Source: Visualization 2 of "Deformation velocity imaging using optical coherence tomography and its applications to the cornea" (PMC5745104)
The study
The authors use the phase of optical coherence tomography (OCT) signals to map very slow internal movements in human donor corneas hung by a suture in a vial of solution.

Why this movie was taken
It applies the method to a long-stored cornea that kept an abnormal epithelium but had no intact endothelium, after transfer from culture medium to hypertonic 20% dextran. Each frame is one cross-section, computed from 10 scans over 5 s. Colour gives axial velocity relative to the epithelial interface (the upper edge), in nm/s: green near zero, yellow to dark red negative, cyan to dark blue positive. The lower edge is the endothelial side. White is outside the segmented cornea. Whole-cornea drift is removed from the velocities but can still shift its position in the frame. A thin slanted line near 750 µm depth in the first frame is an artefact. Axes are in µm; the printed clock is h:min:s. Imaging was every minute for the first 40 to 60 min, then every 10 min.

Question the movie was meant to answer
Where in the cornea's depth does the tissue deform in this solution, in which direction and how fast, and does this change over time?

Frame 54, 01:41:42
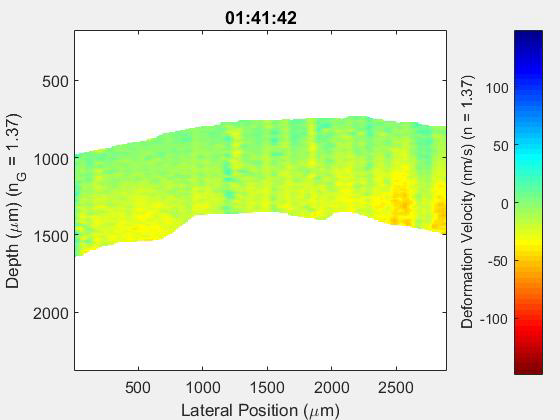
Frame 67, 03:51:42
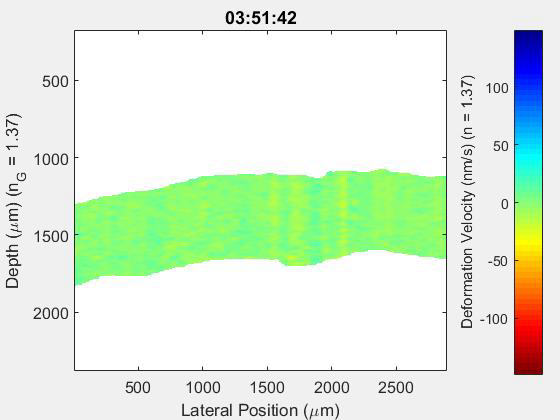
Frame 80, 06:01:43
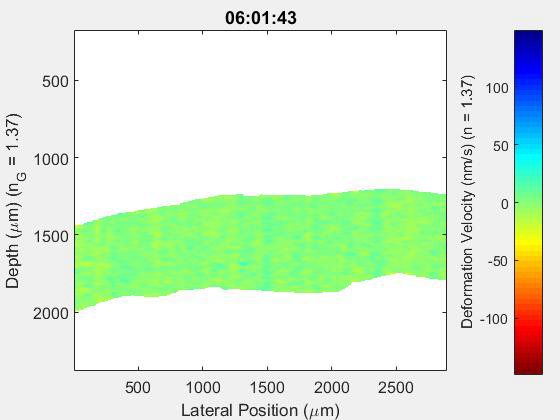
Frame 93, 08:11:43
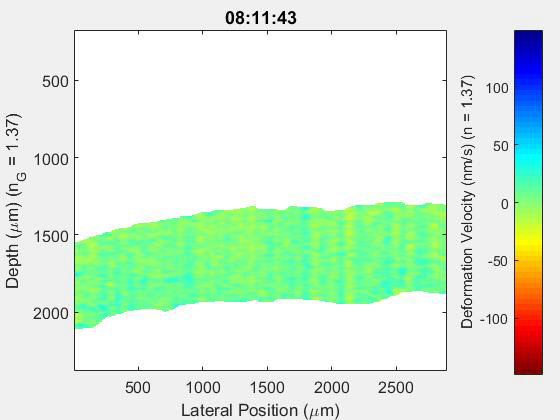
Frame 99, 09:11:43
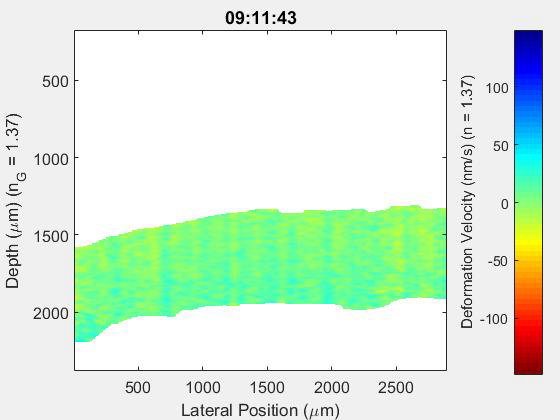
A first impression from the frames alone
The late re-expansion speeds up instead of levelling off. Seen (section averages): rear velocity rises from about +1 to +4 nm/s after 07:00 to about +5 at 08:11 and +7 to +10 at 09:11, with a smooth depth gradient in all regions. Passive recovery toward a fixed balance should slow with time, so acceleration suggests the driving force or a barrier is itself changing. Possibilities (inference): dextran progressively entering the stroma, the epithelium starting to leak, loss of matrix restraint or proteoglycan change, bath dilution, temperature drift, or a rising refractive index lengthening the optical path. The outline gained only about 10 µm in the last hour against nearly 30 predicted, so the true rate is unsettled.

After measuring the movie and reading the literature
Late corneal swelling speed-up fails the thickness test
The colour maps of one cornea do show its back moving away faster between 7 and 9 hours, but a companion movie of the same cornea shows its thickness growing only slowly then and for nine more hours, so a lasting speed-up is not supported, although why the maps rise is unknown.

A swollen donor cornea in 20% dextran first thins, then slowly thickens. The source attributes the thickening to dextran entering the stroma. The first reader saw late expansion speeding up and inferred a changing force or barrier. What would settle that is missing: no inert control, no weight, no temperature log, no velocity maps beyond 9.2 h, and only one cornea with such a movie.

The velocities are really in the maps. The deepest tenth moves at +4.1, +7.8 and +10.0 nm/s at 07:11, 08:11 and 09:11, with a smooth depth gradient left, centre and right. At the last frame 97% of columns agree; 9 of 12 steps are increases. But the course is uneven. The difference had reached +5 at 05:11, dropped in the next frame, went negative at 06:31-06:51, then rose again. The trend begins in a trough.

The companion movie follows the same cornea, outlined, to 18.5 h. Rates agree from 3.4 to 7 h, then part: 10.5 nm/s in the maps against 1.7±0.8 in the outline from 8 to 9.25 h. Over the next nine hours thickness grew 2.72±0.07 nm/s, no two-hour window passed 4.1, and 88 µm was gained where the final map rate, merely held, would have given about 400. In this one cornea, then, a lasting acceleration of thickening is refuted. That the maps were wrong at 7-9 h is not shown.

Some measurements go against a simple bias. The outline is imperfect: over frames 87-99 the centre thinned by 14 µm while the sides gained 22-26, and at frames 75-80 it outran the maps, 18 against 7 µm. Summed over all re-swelling, the maps exceed it only 84 to 58 µm. Thickness curves slightly upward after 7 h and does not level off, as the reader's premise about passive recovery would want. Speckle tracking inside the tissue could not decide.

The cause of the late rise is untested. Rising refractive index should lengthen the outlined thickness too (inference). Drift slowed as velocity rose. Speckle contrast fell in the same hours, a hint of changing signal, no more.

All four source figures were viewed; re-swelling, the 552 min map and the thickness curve are there, but not this comparison. Dextran penetration is known from eye-bank work. What is left is a caution: over frames 92-99 the maps sum to 47 µm where the outline gained 6, so late velocities should not be read as thickening rates unchecked. No new corneal process is needed.

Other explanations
1. Lasting change in driving force or barrier (epithelial leak, matrix loss, bath dilution, accelerating dextran entry): about 0.08 as a cause of the 7-9 h rise. For: smooth uniform gradient; slight upward curve of thickness. Against: thickness rates 9-18 h are 2-4 nm/s, not 12 or more.
2. Velocities right, drawn rear edge lagging, then the rate fading: within the 0.35 above, about 0.2. For: over frames 87-99 thickness changed +26/-14/+22 µm left/centre/right while maps sum to 69/52/63, and the left intensity edge later rises 7.2 nm/s (9.2-11.2 h). Against: the outline needs roughly 5 more hours to reach the summed thickness.
3. Rising refractive index: below 0.05. Outline thickness is optical too, at fixed index 1.37, so it should grow nearly equally (inference).
4. Whole-cornea drift: unlikely. It slowed from 11 to 7 nm/s as velocity rose, rho -0.33, p 0.06, and uniform drift gives no depth gradient.
5. Colour steps or random noise: excluded for the averages.
6. Temperature, source or spectrometer drift: could give a depth-linear gradient; untested.

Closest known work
PMC5745104 (source, opened): nearest; same cornea, re-swelling attributed to dextran, thickness to 18.5 h. Left over: the late velocity time course and its mismatch with thickness.
PMC3501186 (opened, passages): states that Dextran T500 does penetrate cornea, and corneas in other thinning media (PEG 10,000, Poloxamer 188) were thickening by day 6; days, not hours, and no depth-resolved motion.
PMC11258322 (opened, passages): phase OCT strain in porcine cornea, PBS and 5-7% dextran media, 45 min; tonicity sets swelling or thinning; no late re-swelling.
PMC8838169, PMC10004177 (not opened, abstract openings): phase OCT osmotic strain in cartilage and gels.
Schnitzler et al., cited by the source, not opened.

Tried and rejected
First colour calibration. Early strong velocities from the linear decode are clipped and unused. Intensity-based rear edge: -2.0 nm/s over 7-9.25 h with sections disagreeing, 3.15 nm/s over 9.2-18.6 h; too noisy for 7-9 h. Speckle tracking frame to frame: correlations near chance through the mid-period; with pooling, 4.6±16.8 nm/s at frames 93-99, 1.3±1.4 at 116-125, -3.1±2.6 at 136-145 and an implausible -20±6 at 144-152, probably the fixed horizontal line crossing the rear; a synthetic stretch of 0.3 or 0.7 px was recovered as 0.16 and 0.99, so the method is weak. No weight is put on it. Drift as cause. The main-movie outline is a constant 38 µm or so thicker than the red-line thickness late on, a mask or scale offset. Fig. 1e read by eye, no file to digitise.

